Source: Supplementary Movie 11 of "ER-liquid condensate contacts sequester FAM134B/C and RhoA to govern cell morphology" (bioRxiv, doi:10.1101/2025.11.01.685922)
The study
The authors use mouse pancreatic ductal adenocarcinoma (PDAC) cells to study FAM134B and FAM134C, receptors in the endoplasmic reticulum membrane that act in ER-phagy, and PRKAR1A, a cAMP-binding protein. They ask whether these proteins have a part in how cells respond to cAMP, including in shape and movement.

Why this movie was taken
It is one of four spheroid invasion movies (wild type with DMSO or forskolin; Fam134b/c or Prkar1a knockout with forskolin). This one is the Fam134b/c double knockout, embedded in collagen type I and given 40 µM forskolin, which raises cAMP, for the final 20 h according to the legend. Single-panel Incucyte brightfield, no fluorescent marker; the spheroid appears dark. Images are 4 h apart. The legend says 40 h, but the printed clock runs from 0 h to 1 d 8 h (32 h) in the usable frames, so the exact frame at which forskolin was added is uncertain. Scale bar 1 mm; field 4.34 x 3.25 mm.

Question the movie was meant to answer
How do the spheroid's outline and its cells change in the collagen over time, before and after forskolin is added?

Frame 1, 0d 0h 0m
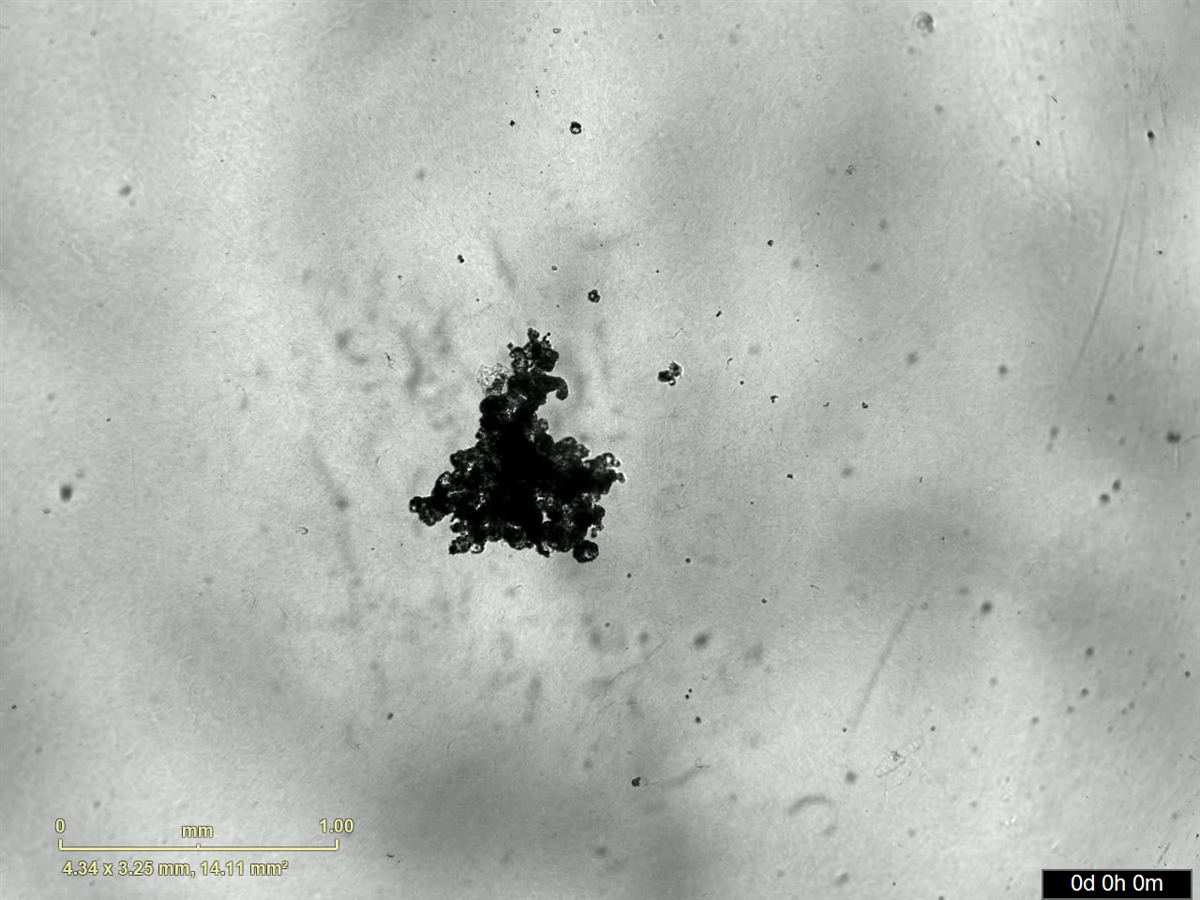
The system is a clump of mouse pancreatic cancer cells lacking FAM134B and FAM134C, set in collagen I, the main fibrous protein of the stroma around such tumours. To invade, cells at the rim must grip the fibres through integrins, extend protrusions, pull with actomyosin and often cut a path with proteases, while cell-cell adhesion decides whether they leave singly or as strands. Forskolin will act on this machinery by switching on adenylyl cyclase. The cAMP produced binds PRKAR1A, a regulatory subunit of PKA, and frees the catalytic subunits, which in many cell types restrain RhoA and remodel actin. FAM134B and FAM134C normally hand pieces of ER to autophagy, so the double knockout tests whether the response to cAMP depends on them.

At time zero the cells have packed into an irregular, three-armed aggregate about 0.8 mm across, rather than a smooth sphere, and its core is thick enough to block the light. Its knobbly rim is made of rounded cells and small lobes, with no clear spindle-shaped cells or strands entering the gel, so the arms probably reflect how the clump assembled, not invasion. A paler, grainy patch beside the upper arm may be loosened or dying cells, and a few small clusters lie apart.

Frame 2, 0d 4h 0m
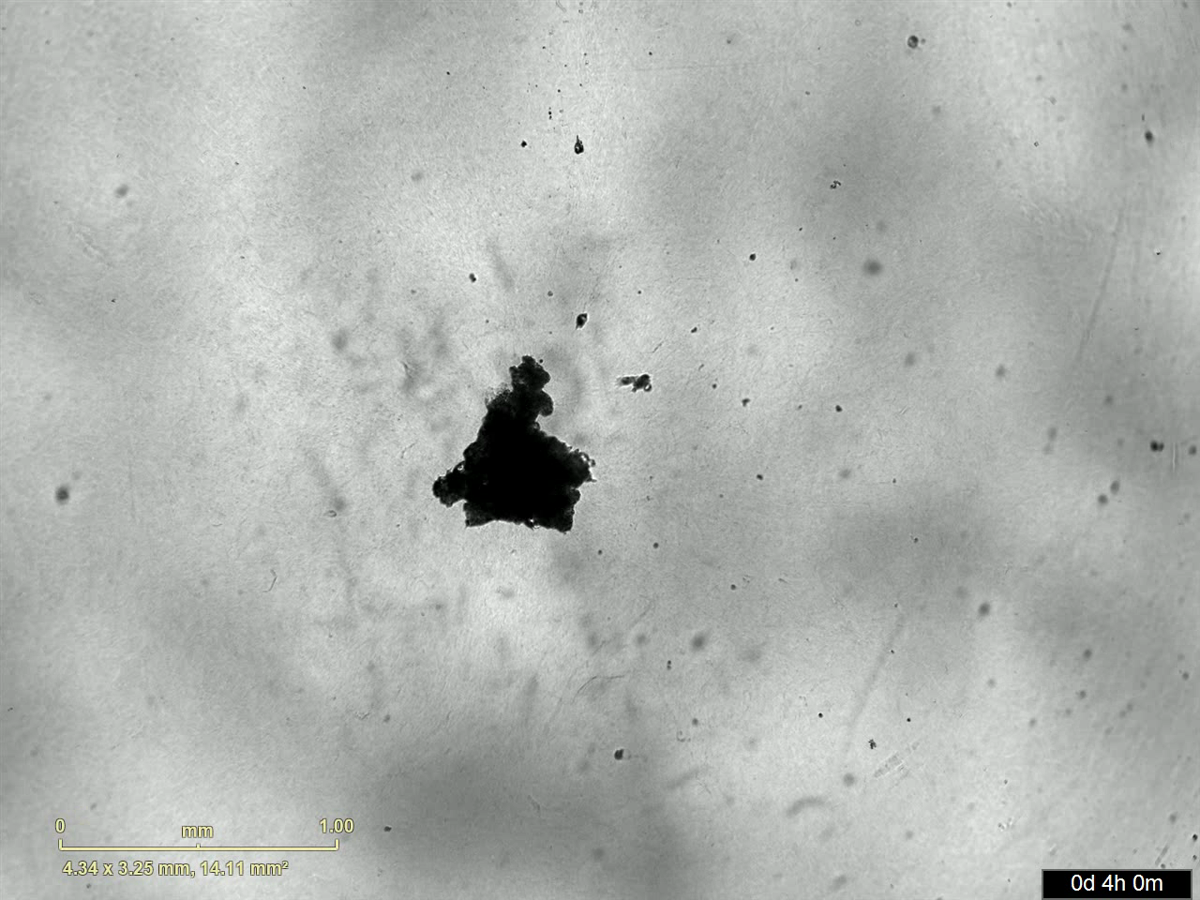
The cells are pulling the loose aggregate together into a compact mass, and apparently pulling on the collagen too. The clump shrinks by about a quarter in both height and width, its internal gaps close, and the separate rounded lobes merge into a smoother, more opaque body that keeps its three arms. Cell-cell adhesion coupled to actomyosin tension probably drives this. Cell loss explains it less well, since the mass gets denser and sheds no obvious debris.

Small bodies in the gel above, beside and below the clump all move toward it, some by about 0.1 mm, while out-of-focus marks barely shift. Such convergence points to cells hauling in collagen fibres, probably through integrins, rather than stage drift. Two single cells or small clusters above the clump become teardrop-shaped and one beside it elongates, suggesting they are gripping the matrix.

The rim shows a few tiny points but no invading strands. By either timeline this precedes forskolin, so the double knockout does not prevent contraction.

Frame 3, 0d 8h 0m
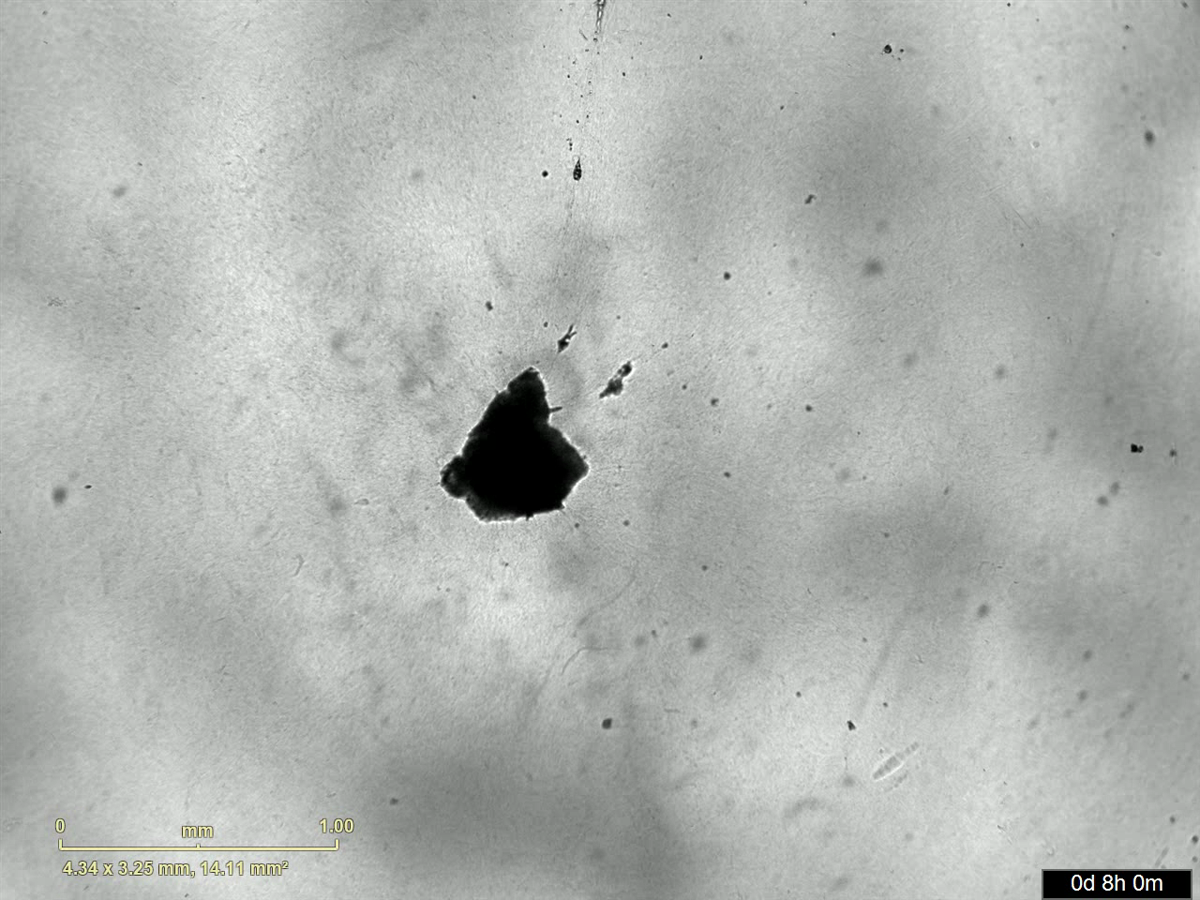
The cells are still tightening the clump and the collagen around it, and the first rim cells are beginning to reach out. Compaction has slowed: the mass loses about a tenth of its height and width. Its separate lobes now fuse into an almost continuous edge, except for one rounded lobe at the side arm, as expected if cell-cell contacts and cortical tension are spreading around the surface.

In-focus bodies again converge on the clump by up to about 0.1 mm, some from 2 mm away, so traction seems to travel far through the fibre network. Fine lines now run from the upper arm toward the satellite cells, probably collagen aligned under tension. The nearest satellite cell becomes a forked spindle, and the neighbouring cluster turns to lie radially, perhaps following those fibres or being carried by them.

A thin spike about 50 µm long projects from the concave flank, with tiny ones below, probably protrusions or single leading cells. Forskolin should not yet be present, so the double knockout cells can begin this without it.

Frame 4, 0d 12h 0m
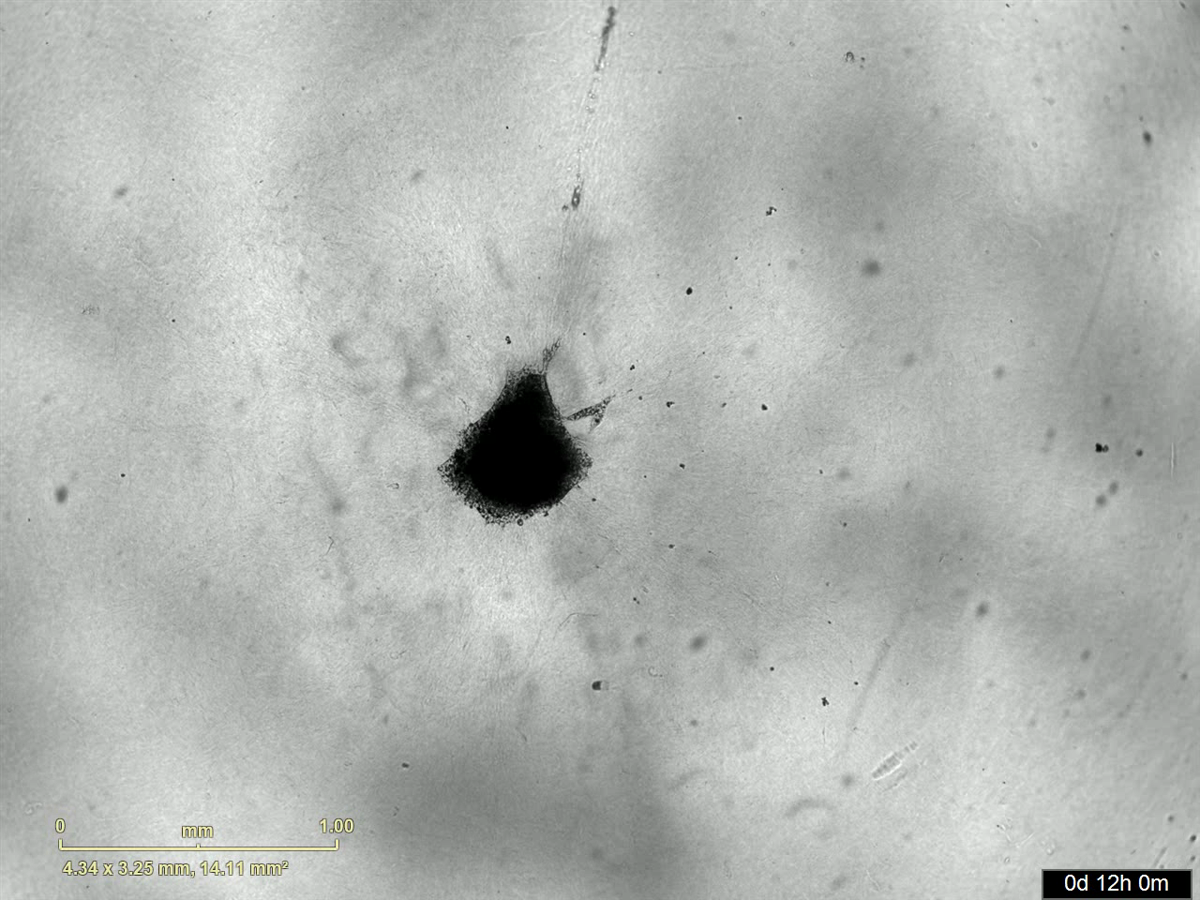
The rim cells are loosening and starting to spread into the collagen while the mass keeps pulling on it. The overall outline has stopped shrinking. The sharp edge has become a grainy fringe of small rounded and pointed cells, thickest at the base and side arms, around a rounder dense core, and the side-arm lobe has merged into it. Rim cells are probably trading neighbour contacts for matrix contacts, though dying or shed cells could also look grainy.

Bodies across the gel still move inward by about 0.13 mm, so traction persists although compaction has ended. The satellite spindle now meets the upper arm, and the neighbouring cluster joins the flank where the spike stood, forming cellular bridges. These cells look paler and stretched, as if flattened along fibres. Aligned collagen above the upper arm is clearer.

Forskolin for the final 20 h of a 40 h run would be added at about 20 h, so this loosening probably begins without it.

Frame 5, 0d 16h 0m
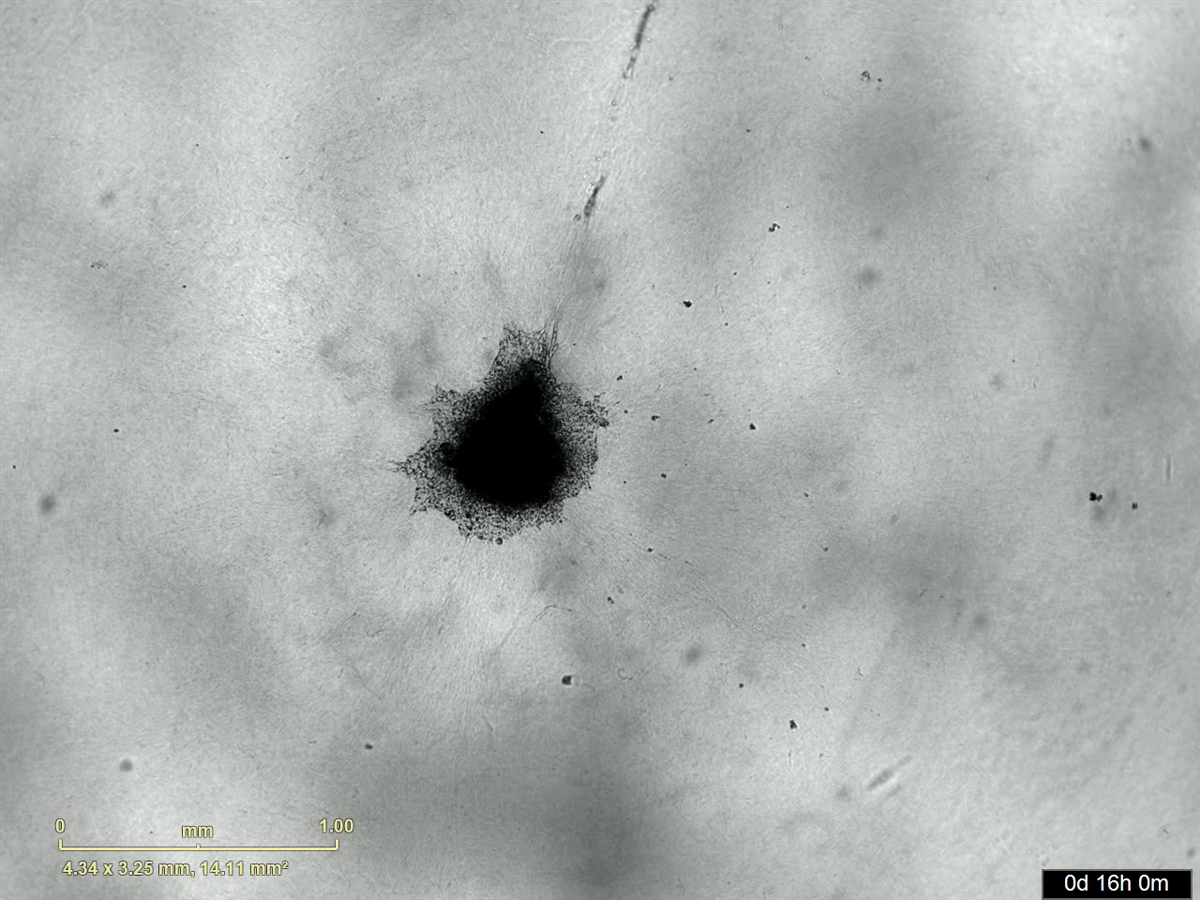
The knockout cells have switched from compaction to collective spreading. A semi-transparent skirt about 0.1 mm wide now surrounds the clump, which widens from about 0.55 to 0.8 mm. Four hours is too short for division alone to build this skirt, so cells are probably leaving the mass and spreading into connected layers. The opaque core does not shrink in outline, but it blocks light too fully to show whether it thins in depth. The skirt stays continuous, with pointed tips joined by shallow arcs and no clear single-cell escape. This suggests leading cells gripping collagen while their neighbours stay attached. The bridging cluster is absorbed into the skirt, and the distant cells above lengthen into spindles along the aligned fibres.

Bodies in the gel turn around the clump by about 4° without coming closer, and out-of-focus marks also move by 0.03–0.05 mm, so the gel or plate was probably disturbed. The steady inward haul of the first 12 h has left no further convergence here: contraction has paused, or slight recoil of the disturbed gel hides it.

Forskolin is due at about 20 h, so this spreading probably starts without it; an earlier addition cannot be ruled out from the images.

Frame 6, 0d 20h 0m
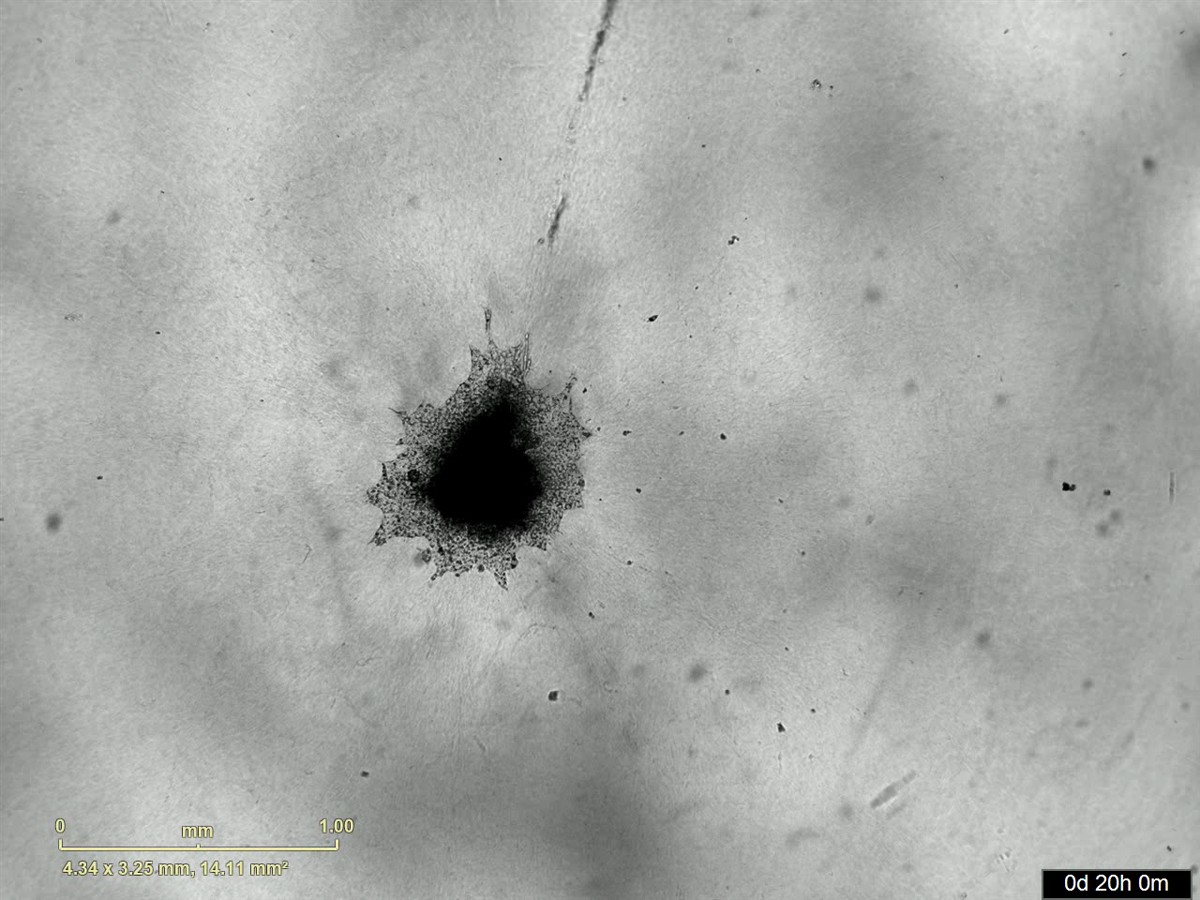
The knockout cells are still spreading as a connected sheet, and leading points at its edge are now growing into short strands. The skirt widens from about 0.12 to 0.16 mm while the opaque core keeps its size, so the mass probably feeds the sheet by thinning in depth, which its opacity hides. Cells fill the hollows between the old arms, making the overall outline rounder. Smooth concave arcs between sharper tips suggest an edge under actomyosin tension, anchored where cells grip collagen. At the upper arm, a narrow strand about 0.13 mm long with a thicker tip reaches out, probably one or a few cells still attached. No clear single-cell escape is visible.

The gel swings back by about 3°, opposite to its previous turn, and slides by about 0.1 mm beyond a shift of the whole field. Such reversal points to passive movement of gel and plate, not to cell traction. Once it is set aside, bodies approach by only about 0.02 mm, so net contraction remains low despite active spreading.

Forskolin for the final 20 h would be added at about this time, so the spreading seen so far cannot be assigned to cAMP.

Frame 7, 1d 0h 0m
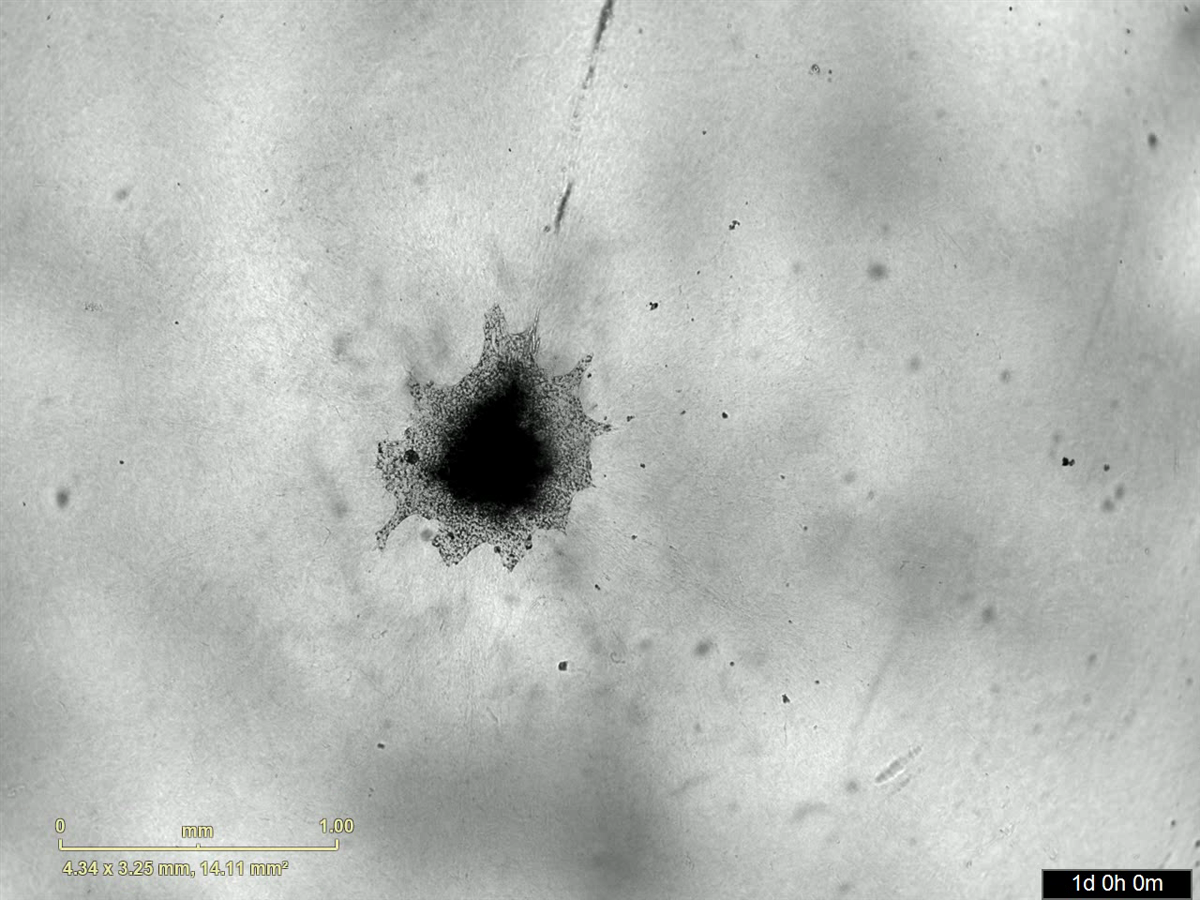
The knockout cells are now invading collectively: spreading is gathering into a few multicellular fingers while the sheet between them advances little. A pointed corner beside the base extends by about 0.1 mm into a narrow-necked finger, flanked by deeper concave arcs. At the upper arm, the thin strand broadens into a tongue several cells wide while its tip draws back by about 0.06 mm, so followers have probably filled in behind a leader that lost ground. The tip at the opposite shoulder also lengthens and thickens. All stay attached, implying that cell-cell adhesion holds. The skirt widens only by about 0.02 mm, and the opaque core shrinks by about a tenth, so the core probably still supplies cells.

The whole field shifts, out-of-focus marks included. Beyond that shift, in-focus bodies converge by about 0.03–0.04 mm, more than in either of the last two intervals, so the cells still pull on the collagen.

Forskolin should now have been present for up to about 4 h. In many cells cAMP acting through PKA restrains RhoA, yet these cells neither retract nor scatter and their pull on the gel does not fade. Whether cAMP promotes the fingers needs the comparison movies.

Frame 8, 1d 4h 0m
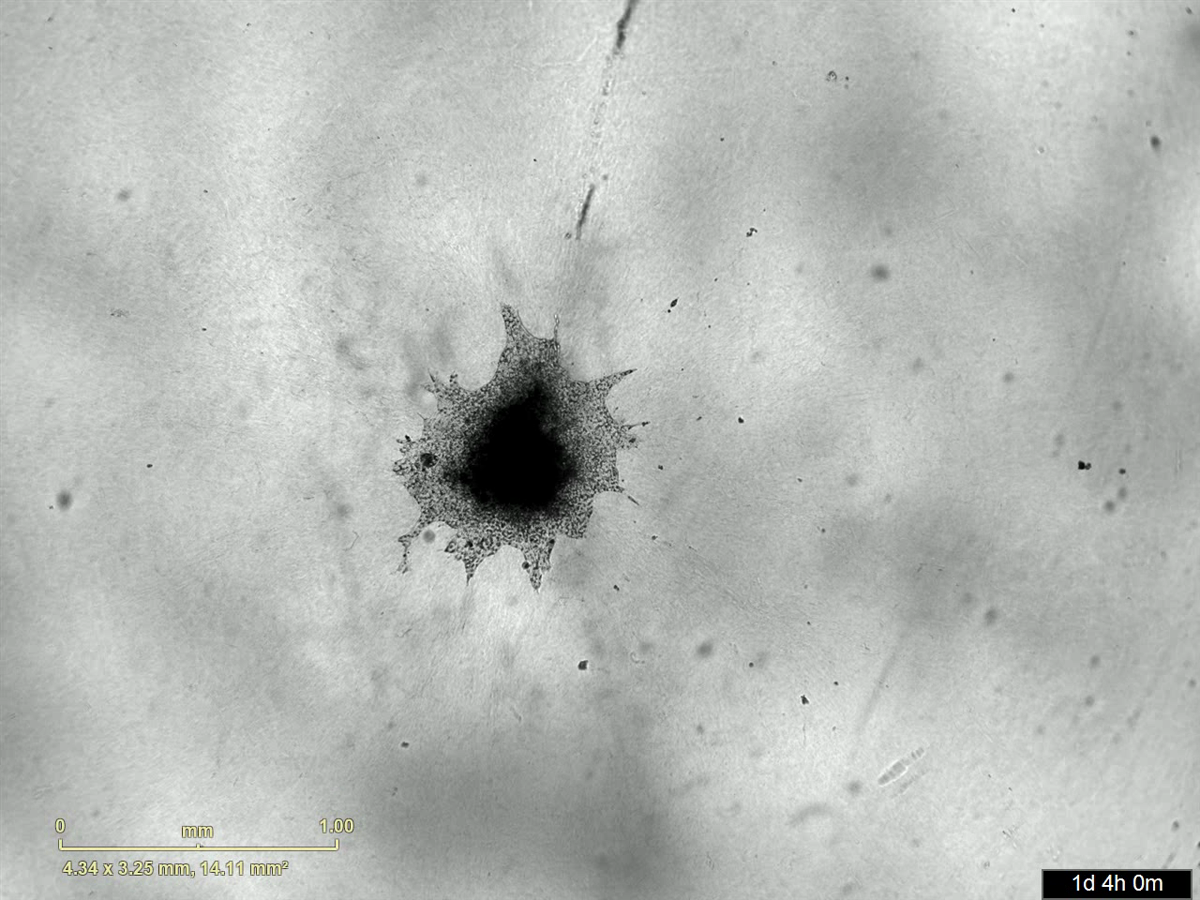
The knockout cells are still invading mainly as a connected sheet, but its fingers are now narrowing into spiky tips. Beyond a sideways shift shared by the clump and in-focus bodies, the finger beside the base and the nearby basal point lengthen by about 0.07 mm. The shoulder tip swings sideways as it becomes a tapered spike, ending only about 0.05 mm farther out, as if its leader had found a new grip. Deeper arcs separate the tips, consistent with leaders pulling outward while the edge between stays tense. The upper tongue does not advance; its tip tapers while its base stays broad. The core barely changes.

A spindle about 0.05 mm long lies just beyond the lower flank, and small bodies line up ahead of another spike. These may be leaders breaking loose, the first hint of single-cell escape, though thin links could be unseen. A rounded satellite beside the clump also elongates, probably gripping collagen.

In-focus bodies converge by only about 0.02 mm, so net contraction is weak. With forskolin probably present for up to about 8 h, protrusion clearly continues; its dependence on cAMP remains untested here.

